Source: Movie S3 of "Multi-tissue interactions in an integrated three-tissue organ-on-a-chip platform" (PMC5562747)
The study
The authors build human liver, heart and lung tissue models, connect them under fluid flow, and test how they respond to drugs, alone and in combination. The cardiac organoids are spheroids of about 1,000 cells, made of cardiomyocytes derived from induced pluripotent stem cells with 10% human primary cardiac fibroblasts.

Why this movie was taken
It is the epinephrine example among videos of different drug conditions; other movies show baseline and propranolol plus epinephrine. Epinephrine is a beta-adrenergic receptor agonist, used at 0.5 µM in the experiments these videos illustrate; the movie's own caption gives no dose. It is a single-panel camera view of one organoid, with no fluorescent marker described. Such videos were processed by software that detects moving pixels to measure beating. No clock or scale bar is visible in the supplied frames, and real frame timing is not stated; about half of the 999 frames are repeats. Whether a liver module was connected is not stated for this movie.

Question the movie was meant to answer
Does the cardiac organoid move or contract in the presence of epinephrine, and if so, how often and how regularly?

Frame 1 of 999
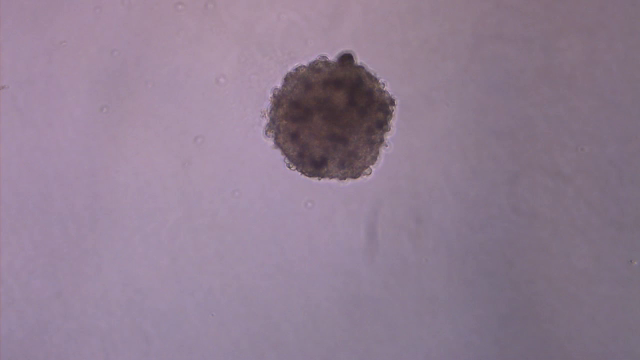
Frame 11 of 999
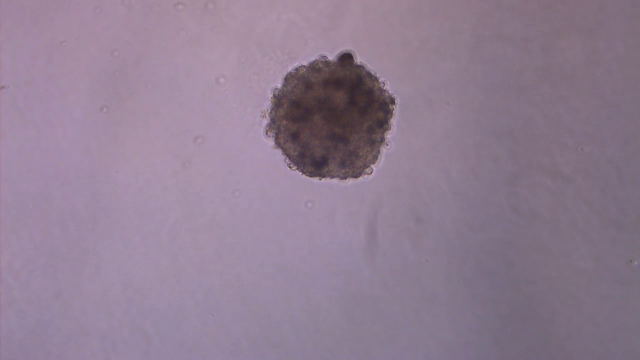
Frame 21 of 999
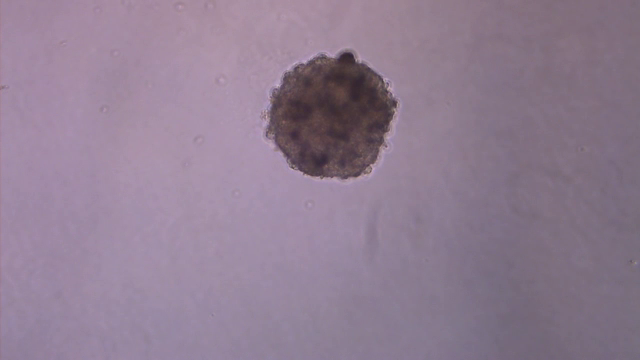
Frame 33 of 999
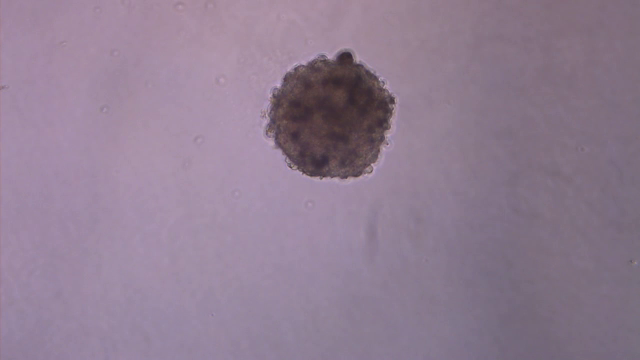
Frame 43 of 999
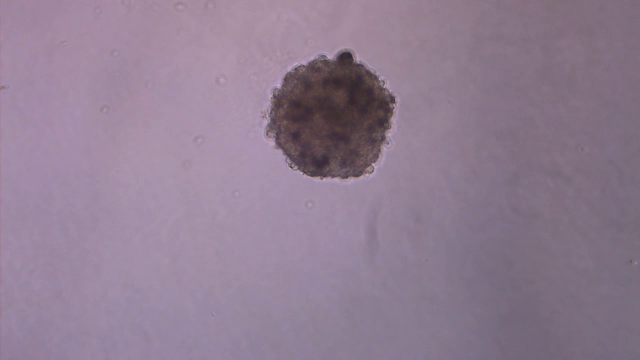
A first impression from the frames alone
The outline undershoots its resting area after contraction, which simple elastic recoil should not produce. The notes report that projected area falls about 0.5% below its starting value near frames 29 to 31 before settling, and that a slight recoil follows later beats. The notes explain this as elastic recoil. From established mechanics, inertia is negligible at this size and speed, so a passive viscoelastic body released from one pull should return without passing its resting shape. Inference: regions with opposite effects on projected area may relax at different times, so a late-relaxing region briefly dominates. A transient drop in resting tone, slip on the floor, or a small tilt are alternatives. If real, it is a label-free sign that relaxation is not synchronous across the organoid.

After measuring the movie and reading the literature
Heart organoid shrinks past rest after each beat
In one epinephrine-treated heart organoid, the outline swells by about 2% in every beat and then briefly falls a fraction of a percent below its resting area (22 of 22 beats), because one side moves inward later than the rest and not because the first movement bounces back.

What could not be tested comes first. There is no calcium, force or side-view recording, so the cause of the late movement is inferred. Three other raw movies, of different organoids, show no clear undershoot (0 of 3; S4 marginal). The claim is therefore about one organoid, not about epinephrine or organoids in general.

What is seen is firm. In each of 22 complete beats the projected area rises by about 2%, then falls below rest, with a trough of -0.69 +/- 0.12% eight kept samples (16 file frames) after onset. Four of five fixed thresholds show it in 22 of 22 beats; the darkest and noisiest shows it in 17, so the size depends on the method. Threshold-free optical flow agrees, with -0.92% divergence. In the first beat the minimum lies at frames 29–31, as first reported.

It is not a bounce of the first movement. A rebound would have the early shape with its sign reversed; the contour at the trough correlates positively with the early one in 22 of 22 beats (cosine 0.01 to 0.42), and interior motion gives +0.18. Instead, the upper-right edge bulges outward first, and the east edge reaches its inward extreme later, in 22 of 22 beats. The west edge is then still outward in 22 and the north edge in 21. The late pattern grows while the early one fades, and repeats between odd and even beats at r = 0.99. The simplest reading is asynchronous mechanics: one flank contracts late or relaxes slowly.

The first reader's argument needs correcting. An uneven passive body can also cross its resting area. Unforced passive decay with two or three exponentials from t+2 or t+3 misses the sharp trough, but three exponentials from t+5 fit the east edge well (R2 0.996), a prolonged synchronous pull was not modelled, and the first recovery step is faster than the tail in only 11 of 22 beats. A whole-body shift also peaks with the trough. Simple roll is disfavoured, since displacement rises from west to east, but some tilt remains possible.

The source paper does not report it in the text read, Fig. 3 or Supplementary Fig. 5: its moving-pixel traces are unsigned. The nearest opened paper, PMC5618030, describes beats propagating across such organoids; PMC7511828 describes regional order of relaxation in cell sheets. What is left as new is modest: a repeatable signed undershoot, and the late flank behind it, in a single organoid.

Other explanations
- Single-pattern elastic or inertial recoil (about 3%): predicts negative cosine; found positive in 22/22 beats. Inertia is negligible at this scale (established mechanics).
- Threshold, focus, codec or drift artefact (about 4%): four of five thresholds, polar edge and flow agree; the fifth does so in 17/22. Keyframe jumps every 15 samples are not locked to the 20–24-sample beat. Background flow at t+8 is 0.12 px.
- Rocking, tilt or slip as main cause (about 14%): the leftward shift peaks at t+7–8 and decays slowly. Simple roll would move the centre most; instead leftward motion rises from -0.61 px (west) to -1.29 px (east), a narrowing. Tilt cannot be excluded without a side view.
- Passive recovery of an uneven viscoelastic body after one synchronous pull (about 14%): modes of opposite sign and unequal rates can cross rest, so the first reader's 'a passive body cannot undershoot' is too strong. Two- and three-exponential unforced fits from t+2–3 miss the sharp trough, but a prolonged synchronous pull was not modelled, and the late tail is compatible with passive recovery.
- Drop in resting tone: predicts uniform shrinkage; the north edge is outward in 21/22 and the west in 22/22 at t+8. Unlikely.

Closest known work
Nearest opened: PMC5618030 (passages): same kind of cardiac organoid and moving-pixel method; Fig. 1D caption marks beat initiation, propagation and culmination at the opposite end. Same: a beat is not simultaneous across an organoid. Left as new: a signed outline-area undershoot and the late inward movement of one flank, in one organoid.
- PMC7511828 (opened, passages): hiPSC-cardiomyocyte sheets; contraction from multiple sites, relaxation from the centre, possibly passively stretched. Same: regional order from label-free motion vectors. Differs: flat sheet with field potentials; no outline.
- PMC4821177 (opened, passages): review; early myocardium stretches later-activated myocardium; delays and unequal relaxation shift phases. Same principle; whole heart and muscle pairs.
- PMC7033479 (opened, passages): spheroid motion pooled over the whole image; no regional timing in passages returned.
- PMC10716988, PMC5805275 (search abstracts only; not opened).

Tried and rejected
- First crop clipped the bud and gave a false late fall in area; redone.
- 'A passive body cannot undershoot': rejected as too strong.
- Same-pattern recoil: rejected (positive cosine 22/22).
- Pure roll: disfavoured by the west-to-east displacement gradient.
- Faster first recovery step as proof of active late pull: tested, 11/22 beats, not supported.
- Undershoot as a general organoid feature: S1 area falls in the beat and returns one way; S5 rises +2.8% and returns without crossing; S4 area minimum is -0.37% at one threshold, about 0 at the other, and flow divergence only -0.10%. Shape during relaxation stays closer to the peak pattern there: cosine about 0.84 (S1), 0.6–0.74 (S4), 0.8–0.89 (S5).
- S5 after about frame 1115 is blurred, then blank, excluded; sampled every third frame, so a very short dip would be blunted.
- Failed runs 15 and 18 were replaced by 16, 17 and 23.

